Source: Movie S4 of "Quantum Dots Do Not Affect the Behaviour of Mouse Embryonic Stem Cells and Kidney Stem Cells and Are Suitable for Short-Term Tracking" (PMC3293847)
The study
The authors load mouse embryonic stem cells (ESC) and mouse kidney-derived stem cells with quantum dots, fluorescent nanocrystals used as a cell-tracking label, and test how the label and the labelled cells behave in culture.

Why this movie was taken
It is one of four time-lapse films of the two cell types with and without mitomycin C, a drug used here to block cell division. This one shows ESC (E14.1a line, strain 129/Ola) labelled for 1 h with 655 nm CdSe/ZnS quantum dots coated with positively charged peptide; the drug treatment was 5 µg/ml for 2 h. Red is quantum dot fluorescence (543 nm excitation, 560 nm longpass); grey is the transmitted-light (phase contrast) image, overlaid in a single panel. Confocal imaging at 37°C and 5% CO2, stated as one image every 10 min for 24 h, starting about 7 h after plating. No clock or scale bar is visible in the two frames seen. Yellow arrows, where present, were added by the authors.

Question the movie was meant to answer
How do quantum-dot-labelled ESC behave over time after mitomycin C treatment, and where is the quantum dot signal relative to the cells?

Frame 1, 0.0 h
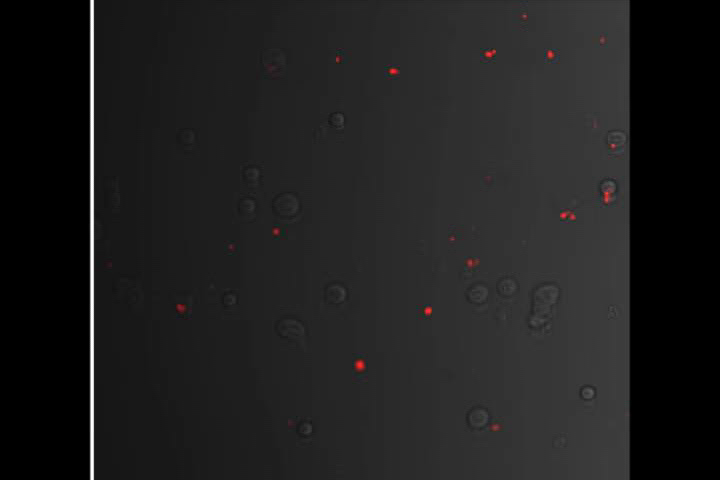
Mouse ESC normally divide fast, roughly twice a day, and grow as tight colonies held together by E-cadherin. These cells were offered quantum dots with a positively charged peptide coat, which sticks to the negatively charged cell surface; in other cells such particles are usually taken up by endocytosis and collect in vesicles near the nucleus. A nanocrystal cannot be copied, so division shares out the label, while exocytosis, cell death or poor uptake would release it or leave it outside. Mitomycin C crosslinks DNA and stalls replication, so it should largely remove dilution by division, but it can also trigger apoptosis. The film therefore probes whether non-dividing cells keep their label and survive.

About 7 h after plating, the ESC are sparse, mostly single and still round, with few signs of spreading; one small, irregular cluster is the nearest thing to a colony. Cell sizes vary, and the smallest, dense ones may be shrunken, dying cells, though one frame cannot show this. Only a few cells carry quantum dot signal, such as two near one edge of the field with spots at their margins. Most bright spots sit apart from any visible cell, probably as aggregates or remains of labelled cells, although thin, low-contrast cells could be missed.

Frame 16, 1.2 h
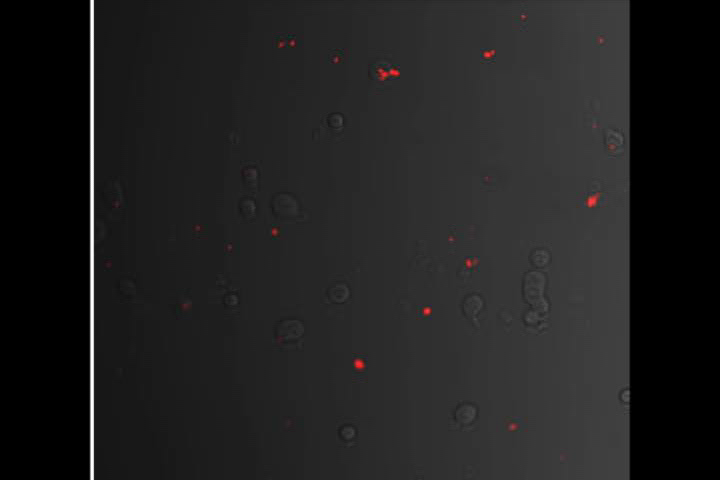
Mitomycin C has not immobilised these cells. Over about an hour some ESC travel several cell diameters while neighbouring cells and most quantum dot aggregates stay put, which rules out whole-field drift. One weakly labelled cell moves, mostly in the second half of the interval, until it meets a bright aggregate that had lain apart. Its own signal had already risen before contact, perhaps through a change in focus, so new uptake is not shown.

Another cell moves up beside the small cluster, and its former neighbour tapers into a tail, suggesting adhesion and actin-driven crawling. Small, round cells also shift, several in the same direction, so loosely attached cells may partly be carried by the medium.

Label moves too: a paired aggregate travels with a faint outline, so my earlier reading of such spots as cell-free was too firm. Elsewhere, a cell and a nearby spot separate. I see no clear division.

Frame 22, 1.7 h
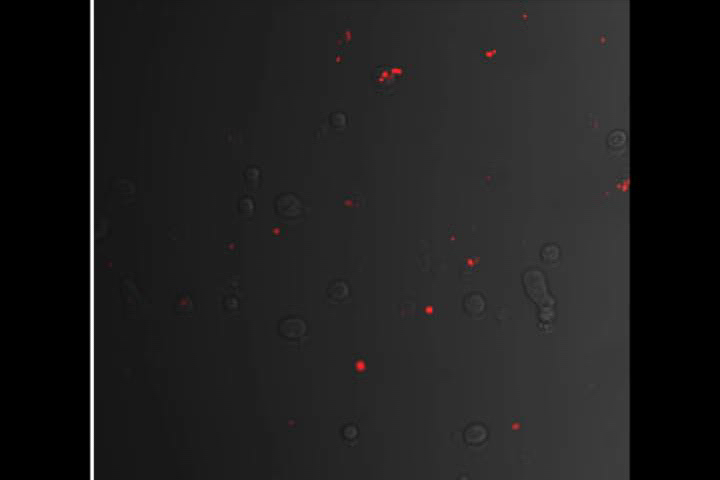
The mitomycin-treated ESC stay motile, and their contacts remain loose. In the small cluster, the cell that had moved up alongside now sits apart from it, while the elongated member leans and narrows toward the lower cells, whose outlines have rearranged beside small fragments. This suggests weak or immature adhesion and cortical tension, with blebbing or early death possible in the fragments. The neighbour that had put out a tail has withdrawn it and rounded up, so that protrusion did not become stable spreading.

Some quantum dot label keeps travelling: the paired aggregate moves a few cell diameters and turns, while a spot close by stays put. The bright aggregate beside a faint outline shifts to the field edge and separates into several spots, consistent with cell-borne label, though passive drift is possible. One labelled cell keeps its bright spots as they rearrange. Faint spots vanish from several other cells, more likely leaving the focal plane than being exocytosed. No division is visible.

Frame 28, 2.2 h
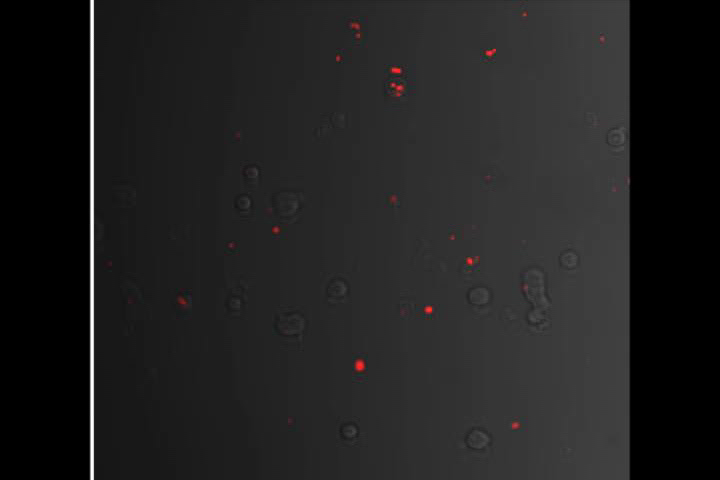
The clearest labelled ESC now shows which quantum dots belong to it. It moves about half a cell diameter or more away from the bright, bar-shaped aggregate it had been touching, carrying several bright spots within its outline while the aggregate stays in place. Its own label is therefore firmly bound or, more likely, held in endocytic vesicles. The aggregate probably sticks to the dish, and contact did not lead to its wholesale uptake.

One small, unlabelled ESC loses its bright rim at 2.2 h, leaving a faint trace in place while other cells stay sharp. Lysis or early apoptosis is likelier than a change in focus, though detachment is possible.

A dim label crosses about two cell diameters with a faint trace beside it, which suggests a thin or out-of-focus carrier cell. In the small cluster, the elongated cell stays joined to its lower neighbour, now broader and less fragmented in appearance, so early death there looks less likely. The detached cell moves farther off. I see no division.

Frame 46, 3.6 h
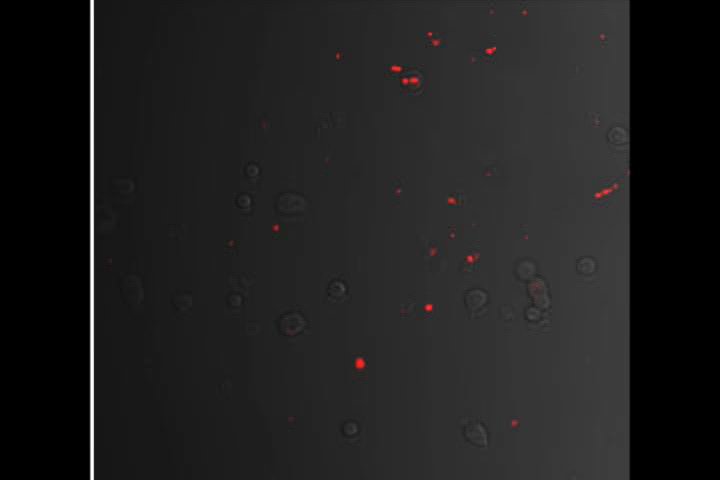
The mitomycin-treated ESC are still reshaping and loosening contacts. In the small cluster, the elongated body lengthens, then resolves into a round cell above and a labelled cell that stays joined to the lower group. No rounded mitotic stage is seen beforehand, so two adherent cells pulling apart seems more likely than division, though a cell already past S phase could still divide. Two other ESC taper to a point, probably from polarised protrusion. A large, faintly labelled one withdraws its thin tail and becomes round by 3.6 h, through loss of adhesion or perhaps entry into mitosis.

The brightest labelled ESC swings about 45° around the stationary bar without moving farther from it, as its separate spots draw into a tighter group; vesicle clustering or rotation of the round cell would explain this. The dim spot with a faint outline travels a few cell diameters and brightens, strengthening the case for a carrier cell.

One cell's label disappears while its outline persists: defocus or detachment are both possible. A row of spots enters from the edge, perhaps on a thin cell.

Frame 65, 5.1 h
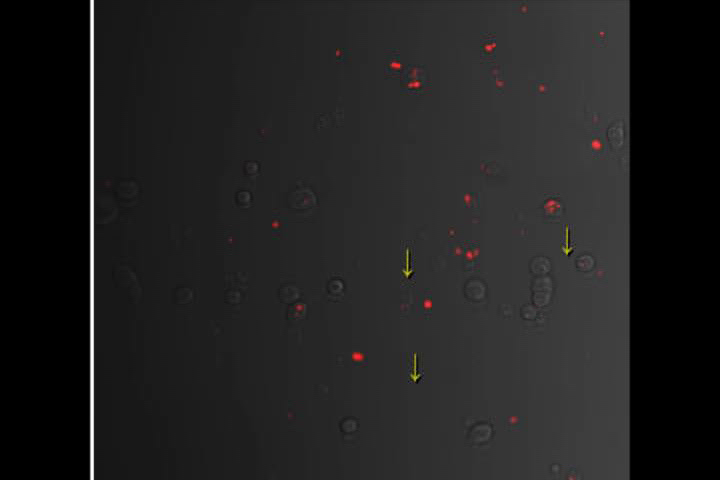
At least one labelled cell clearly switches between stretched and rounded shapes while keeping its label. The row of spots advances from the edge and draws together, then in the last step is replaced at its leading end by a round cell packed with quantum dots. This strengthens my guess of a thin carrier cell: it probably lost rear adhesion and contracted, pulling its vesicles together, although a newly arriving cell is not excluded. It need not be an ESC: in this study's untreated ESC film, migrating feeder fibroblasts carry much of the densest label.

Elsewhere, the large, faintly labelled ESC that had just rounded up is replaced at 4.1 h by two smaller, similar cells in contact, only one of which later shows bright spots. Division with unequal sharing of label is likeliest, perhaps in a cell past S phase when treated; pancreatic stem cells often pass quantum dots to only one daughter (PMC3742022). The nearest neighbours are still in place, so one moving in is unlikely, but images half an hour apart show no furrow.

The large upper cell shows a spot at its margin from 4.1 h, weaker and within the outline at 5.1 h. The small cluster's label fades, through defocus or loss. A large bright aggregate travels without a visible cell, so it may be floating.

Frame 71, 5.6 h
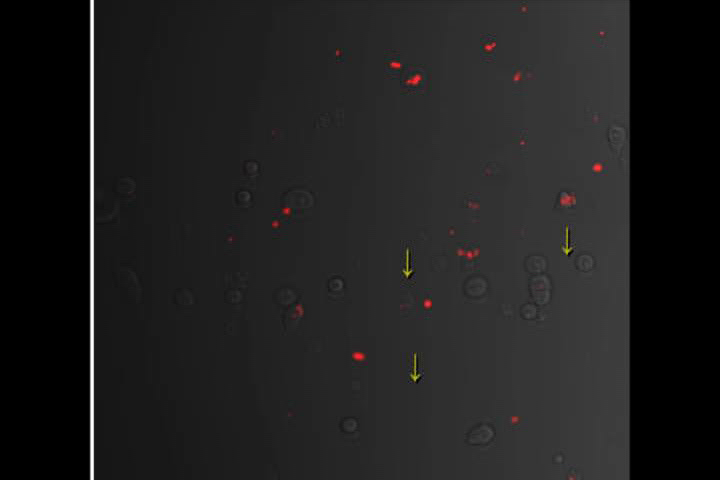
Several mitomycin-treated ESC polarise and begin to stretch, so their cytoskeleton and adhesion remain active. The heavily labelled cell near the small cluster moves almost a cell diameter and tapers behind, while its quantum dots crowd to the opposite side. Movement of the label with the cell again favours vesicles or firm binding; the crowding probably reflects vesicles being displaced as the body changes shape. An unlabelled cell at the field edge also grows a tail, so stretching is not limited to labelled cells.

The candidate daughters remain separate. The labelled one lengthens into a teardrop with its spots at the broad end, but this does not settle whether they arose by division.

Weak signal returns inside the small cluster, favouring defocus over loss for the earlier fading. A nearby cell's faint label disappears, perhaps for the same reason. One large cell broadens as a bright spot appears at its margin; contact is visible, uptake is not. The large aggregate without a visible cell keeps travelling, while several others stay fixed.

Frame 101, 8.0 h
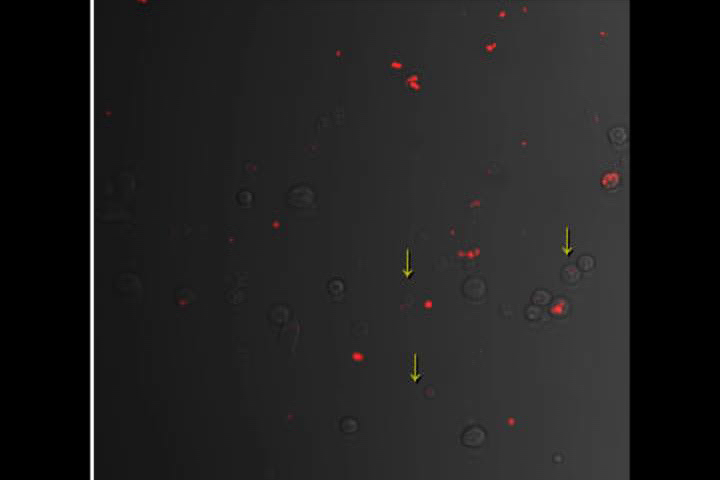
The mitomycin-treated ESC are exchanging contacts rather than consolidating a colony. The cluster's upper cell leaves it and settles against a neighbour, showing weak internal label by mid-interval. Late on, the elongated body separates into two round bodies, one of them blurred. It already looked like a pair, so this is weak evidence for division. In the final step a heavily labelled cell lies beside the group, probably the blurred member coming into focus, although a newcomer is possible.

One of two small, round ESC beside the large upper cell is lost: its rim is sharp at 6.1 h, but only a faint trace remains at 6.6 h, joined later by a weak spot. The other stays sharp, so lysis, apoptosis or detachment is likelier than defocus.

The most heavily labelled cell moves about two cell diameters in all, slowing later, and rounds up with its quantum dots around a dimmer centre, as expected of vesicles around a nucleus. The travelling aggregate vanishes as this cell comes alongside; capture or drifting away are both possible.

The tailed edge cell retracts and rounds. One candidate daughter thins and loses most visible label, perhaps by defocus. The bright spot slides along the large upper cell's margin and is gone by 6.6 h without that cell gaining label, so uptake there is unsupported.

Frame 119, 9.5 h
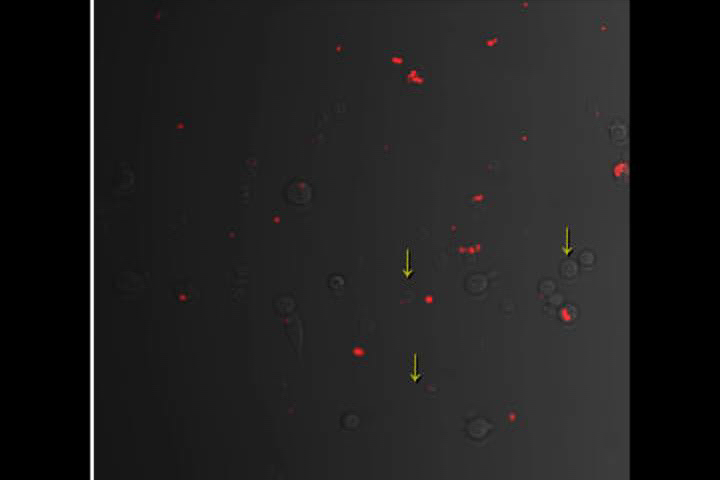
The mitomycin-treated ESC still remodel rather than settle, and the heaviest label stays with its cells. The heavily labelled cell beside the small cluster first pulls away, then lies against the group again by the end, so the contact is reversible. Its quantum dots go from a central mass to a patch on one side, with clear cell body beside it. This fits vesicles clustered next to the nucleus, seen from changing angles as the cell turns. The edge cell's label likewise becomes a notched crescent.

A quantum dot spot appears within the large upper cell at 9.5 h, after none was visible earlier in the interval. Vesicles turning into focus or a newly attached particle would explain it. The remaining small round cell beside it fades to a faint trace by 9.0 h while nearby aggregates stay sharp, so lysis or detachment is likelier than defocus.

Within the cluster, the lower cell gives way to two smaller bodies, with a weak spot nearby. Rearrangement, apoptotic fragmentation or division could each explain this. The thinned candidate daughter widens into a spindle, and a spot appears where it meets its round neighbour. Two large ESC push out short protrusions or blebs. One cell's label dims and then returns, so brief losses elsewhere are poor evidence for exocytosis.

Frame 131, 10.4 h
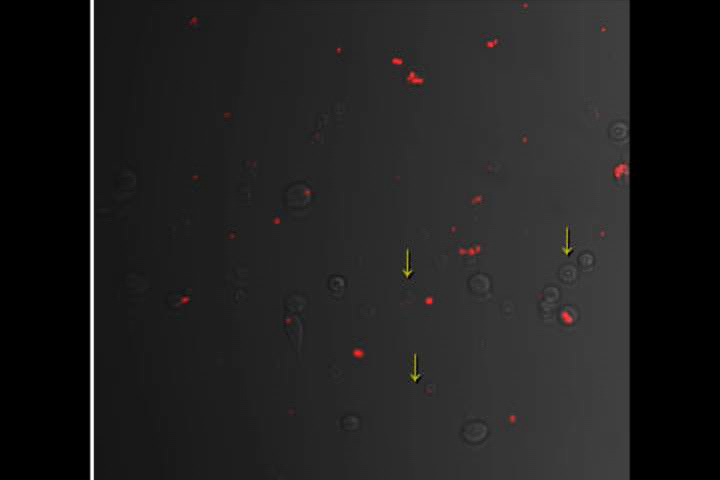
The mitomycin-treated ESC keep testing their surroundings without gaining stable adhesion. The large central cell replaces its short protrusion with a thin, curved tail on the opposite side within half an hour, then withdraws most of it. The other large ESC loses its points and becomes a smooth oval. Fast, reversible protrusions suggest active actin and weak anchorage, though the tail could be a retraction fibre.

Quantum dots stay within the heavily labelled cell as a compact patch that turns relative to the cell body, supporting clustered vesicles in a rotating cell. The large upper cell's spot brightens by 10.0 h and shifts from within its outline to the margin by 10.4 h. This persistence favours label carried by the cell, inside it or on its surface.

In the small cluster, the two lower bodies lose their clear outlines beside a weak spot. Fragmentation, blebbing or overlap could each explain this, and neither death nor division can be read from it.

The round candidate daughter slides over the spindle's broad end while the spot remains on the spindle, so that label probably belongs to the spindle. Two spots without visible cells travel several cell diameters, probably drifting or on cells too faint to see.

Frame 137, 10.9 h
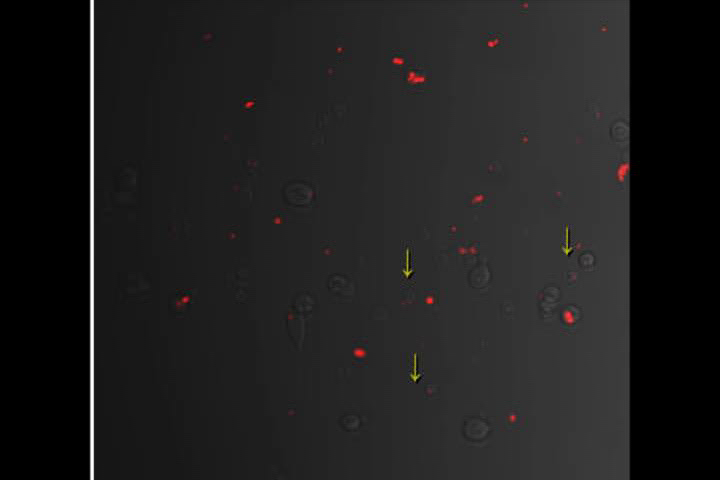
Two mitomycin-treated ESC change abruptly within the same half hour, and at least one has probably died or come loose. Between the small cluster and its outlying neighbour, an intact, round, apparently unlabelled cell at 10.4 h is now only a small, indistinct body with a weak quantum dot spot, below one of the authors' arrows. Apoptotic breakdown or lysis, possibly from unrepaired DNA crosslinks, would fit, but detachment followed by arrival of drifting debris is also possible. A second spot appears nearby, yet a free spot has vanished a short distance away, so release of label from this cell is not established.

Beside the candidate daughters, another unlabelled cell loses its sharp, bright rim and becomes broader and irregular. Early blebbing fits, although a cell that flattens as it spreads would also lose that rim.

The heavily labelled cell keeps its compact patch, so loss is not general. The large central cell stretches to a point toward the adjacent aggregate, now in two dimmer spots; uptake is not visible. The large upper cell keeps a weak spot at its margin. Large shifts of isolated spots still favour drifting.

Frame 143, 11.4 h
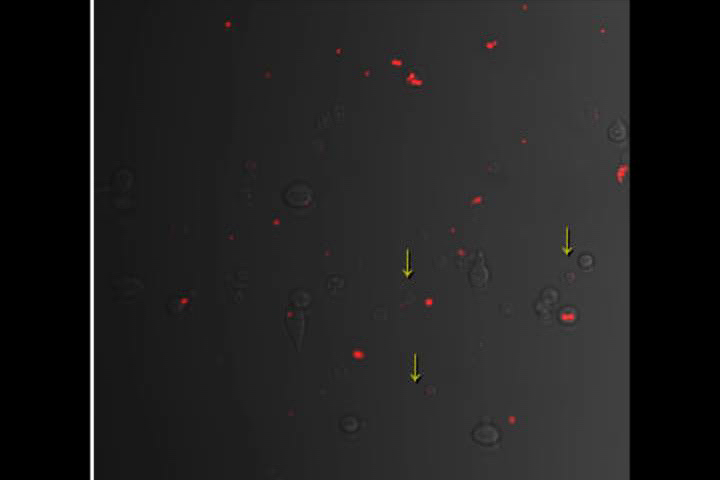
Mitomycin-treated ESC keep contracting and stretching, and one now looks stressed. The unlabelled cell beside the candidate daughters, already irregular and without its bright rim at 10.9 h, has shrunk to a small lobed body. Apoptotic blebbing fits this sequence better than spreading or rapid retraction, but no marker reports death here, so it is not established.

The heavily labelled cell stays round and keeps its quantum dots, now a notched bar across its middle rather than a patch to one side. It resembles a metaphase plate, but the dots do not mark DNA; rearranged vesicles or cell rotation is likelier.

The large central cell remains pointed. One of the two spots near its tip is gone, yet the cell gains no visible label, so uptake remains unsupported. The spindle broadens while keeping its spot, the large upper cell keeps a weak marginal spot, and the large lower cell shifts about half a diameter.

Small, weakly labelled bodies near the arrows persist, which would suit debris or dying cells. Isolated spots elsewhere disappear and appear, probably drifting.

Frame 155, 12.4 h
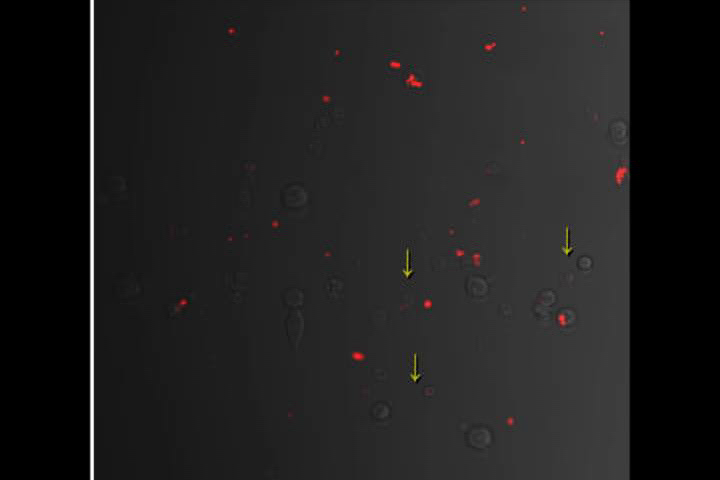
Several mitomycin-treated ESC now retract their points and round up, so their stretching again fails to become stable spreading. The large central cell and the pointed edge cell are both round by 11.9 h and stay so. Actomyosin contraction with weak adhesion would explain this. A quantum dot spot appears where the central cell's tip had been and brightens as the cell sits clear of it. It may be the missing spot refocused, or label left at the retraction site, but the cell gains none.

The heavily labelled cell's bar becomes a one-sided patch without division, further evidence against a metaphase plate and for clustered vesicles in a turning cell. The cell suspected of dying stays small and lobed for a full hour, making brief retraction less likely and degeneration more so.

The spindle keeps its shape but loses its spot, so my assignment of that label to it is weaker. One lower cell travels over a diameter, mostly early; a faint body nearby moves the same way, so passive carriage is possible.

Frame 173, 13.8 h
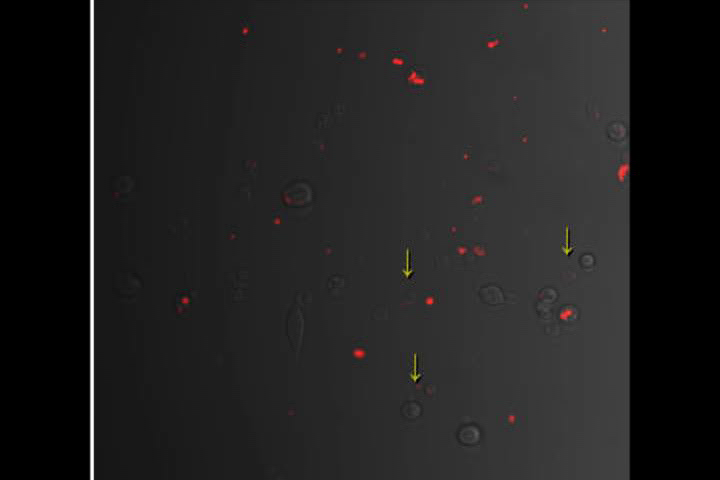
The mitomycin-treated ESC re-polarise, still without lasting spreading. The large central cell, round at first, grows a long, curved tail on the side away from its former tip, moves slightly off the nearby aggregates, then shortens the tail to a stub. This again fits active actin and weak anchorage.

The candidate daughters part early: the round one disappears within half an hour, by detachment or defocus, and the spindle then extends a process where it had been, becoming bipolar. A faint body beside that process could be its remnant.

Quantum dot signal returns to the large, rounded upper cell at 13.8 h, along one margin; its earlier spot, on the opposite side, was last seen at 11.4 h. Vesicles turning back into focus would explain this. A drifting spot came within about two cell diameters at 12.8 h and then vanished, so fresh pick-up is also possible. The heavily labelled cell keeps its label as the patch turns diagonally.

A small unlabelled body travels steadily to the cluster, perhaps as a loose cell or debris. A free aggregate passes close to fixed ones without visibly sticking. The suspected dying cell stays small. I see no clear division.

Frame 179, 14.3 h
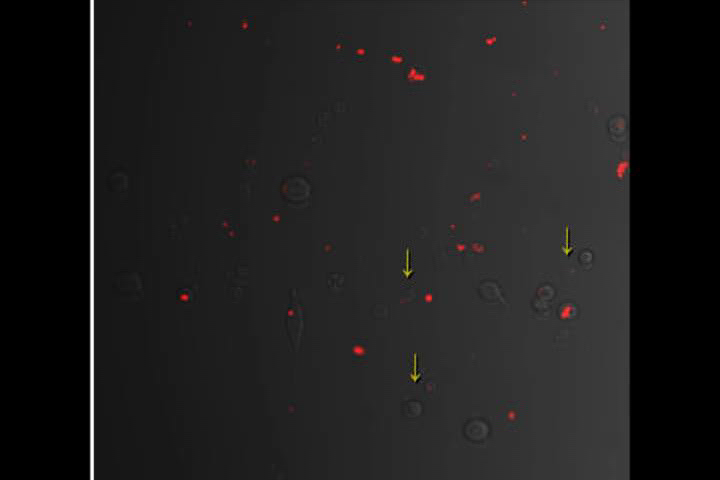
The mitomycin-treated ESC continue to cycle through polarisation, and one may be holding its shape longer. The large central cell regrows a tapered tail from the side that held only a stub, again suggesting active actin and weak anchorage. The spindle stays bipolar, so its two-ended shape outlasts most extensions seen so far; the faint body beside its upper process is gone.

A bright quantum dot spot now lies on the spindle's margin. If it is the earlier label refocused, my doubt at 12.4 h about assigning it to this cell was too strong, but a drifting spot landing there is also possible.

The large, round upper cell keeps its weak marginal signal, favouring cell-associated label over a passing aggregate. One labelled cell's spots merge into a single bar, probably clustering or cell rotation. The heavily labelled cell keeps its patch, and the suspected dying cell stays small. Free spots still come and go; no division is visible.

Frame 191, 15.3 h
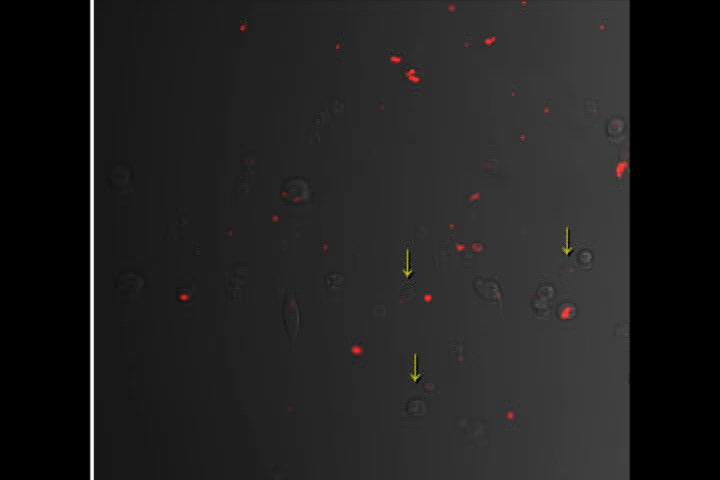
A mitomycin-treated ESC has probably died or come loose. The large lower cell is smooth, round and unlabelled through 14.8 h; half an hour later only a faint, irregular cluster of small bodies lies in its place, while a neighbouring quantum dot spot has not moved. Abrupt apoptotic fragmentation or lysis, perhaps from unrepaired DNA crosslinks, fits best; detachment leaving debris is possible. With no visible quantum dots beforehand, the cell gives no evidence that the label caused its loss.

The large central cell keeps its tail but thins it, and bulges at the opposite end, as a bleb or a new protrusion would. Weak signal appears at the tail base by 14.8 h and persists, from attached debris, uptake or vesicles coming into focus. The round upper cell's marginal label resolves into two spots within its outline, strengthening cell association.

The spindle shortens by up to about a fifth and its spot fades, but it still tapers at both ends, so it holds its shape better than its neighbours. The heavily labelled cell keeps its patch.

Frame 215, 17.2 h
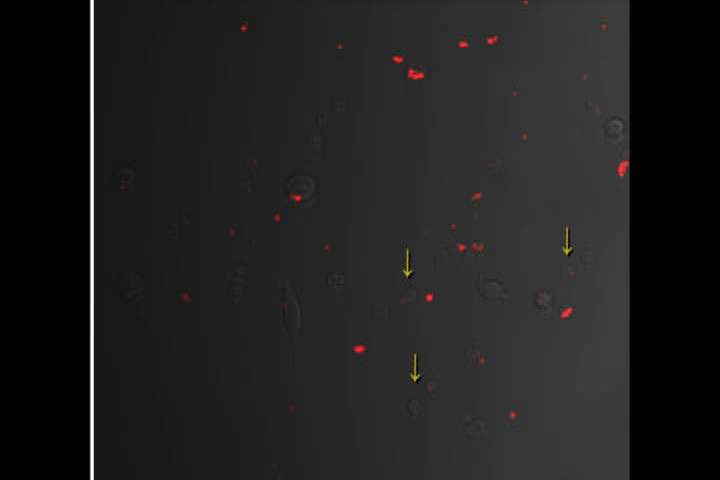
Mitomycin-treated ESC are now being lost in quick succession, most likely by apoptosis or lysis. The small round cell below one of the authors' arrows shrinks to a faint, irregular remnant by 15.9 h. By 16.2 h the unlabelled cell outlying the small cluster is only a faint ghost, and the heavily labelled cell has lost its visible outline. By 16.9 h the cluster has collapsed to one small, lobed body. Nearby aggregates stay sharp, so a general focus change is unlikely, though detachment remains possible.

The heavily labelled cell's quantum dots stay behind as a compact clump, so some bright spots without cells may be remains of dead ones. Because unlabelled cells fail too, unrepaired DNA crosslinks are a likelier common cause than the label, but light stress cannot be excluded.

Survivors still remodel: the central cell withdraws its tail, and the spindle lengthens again. The large upper cell's two spots gather into one by 15.9 h as its signal nearly triples and then stays high, while fixed aggregates hold steady. Vesicle clustering, rotation into focus or added label could each do this.

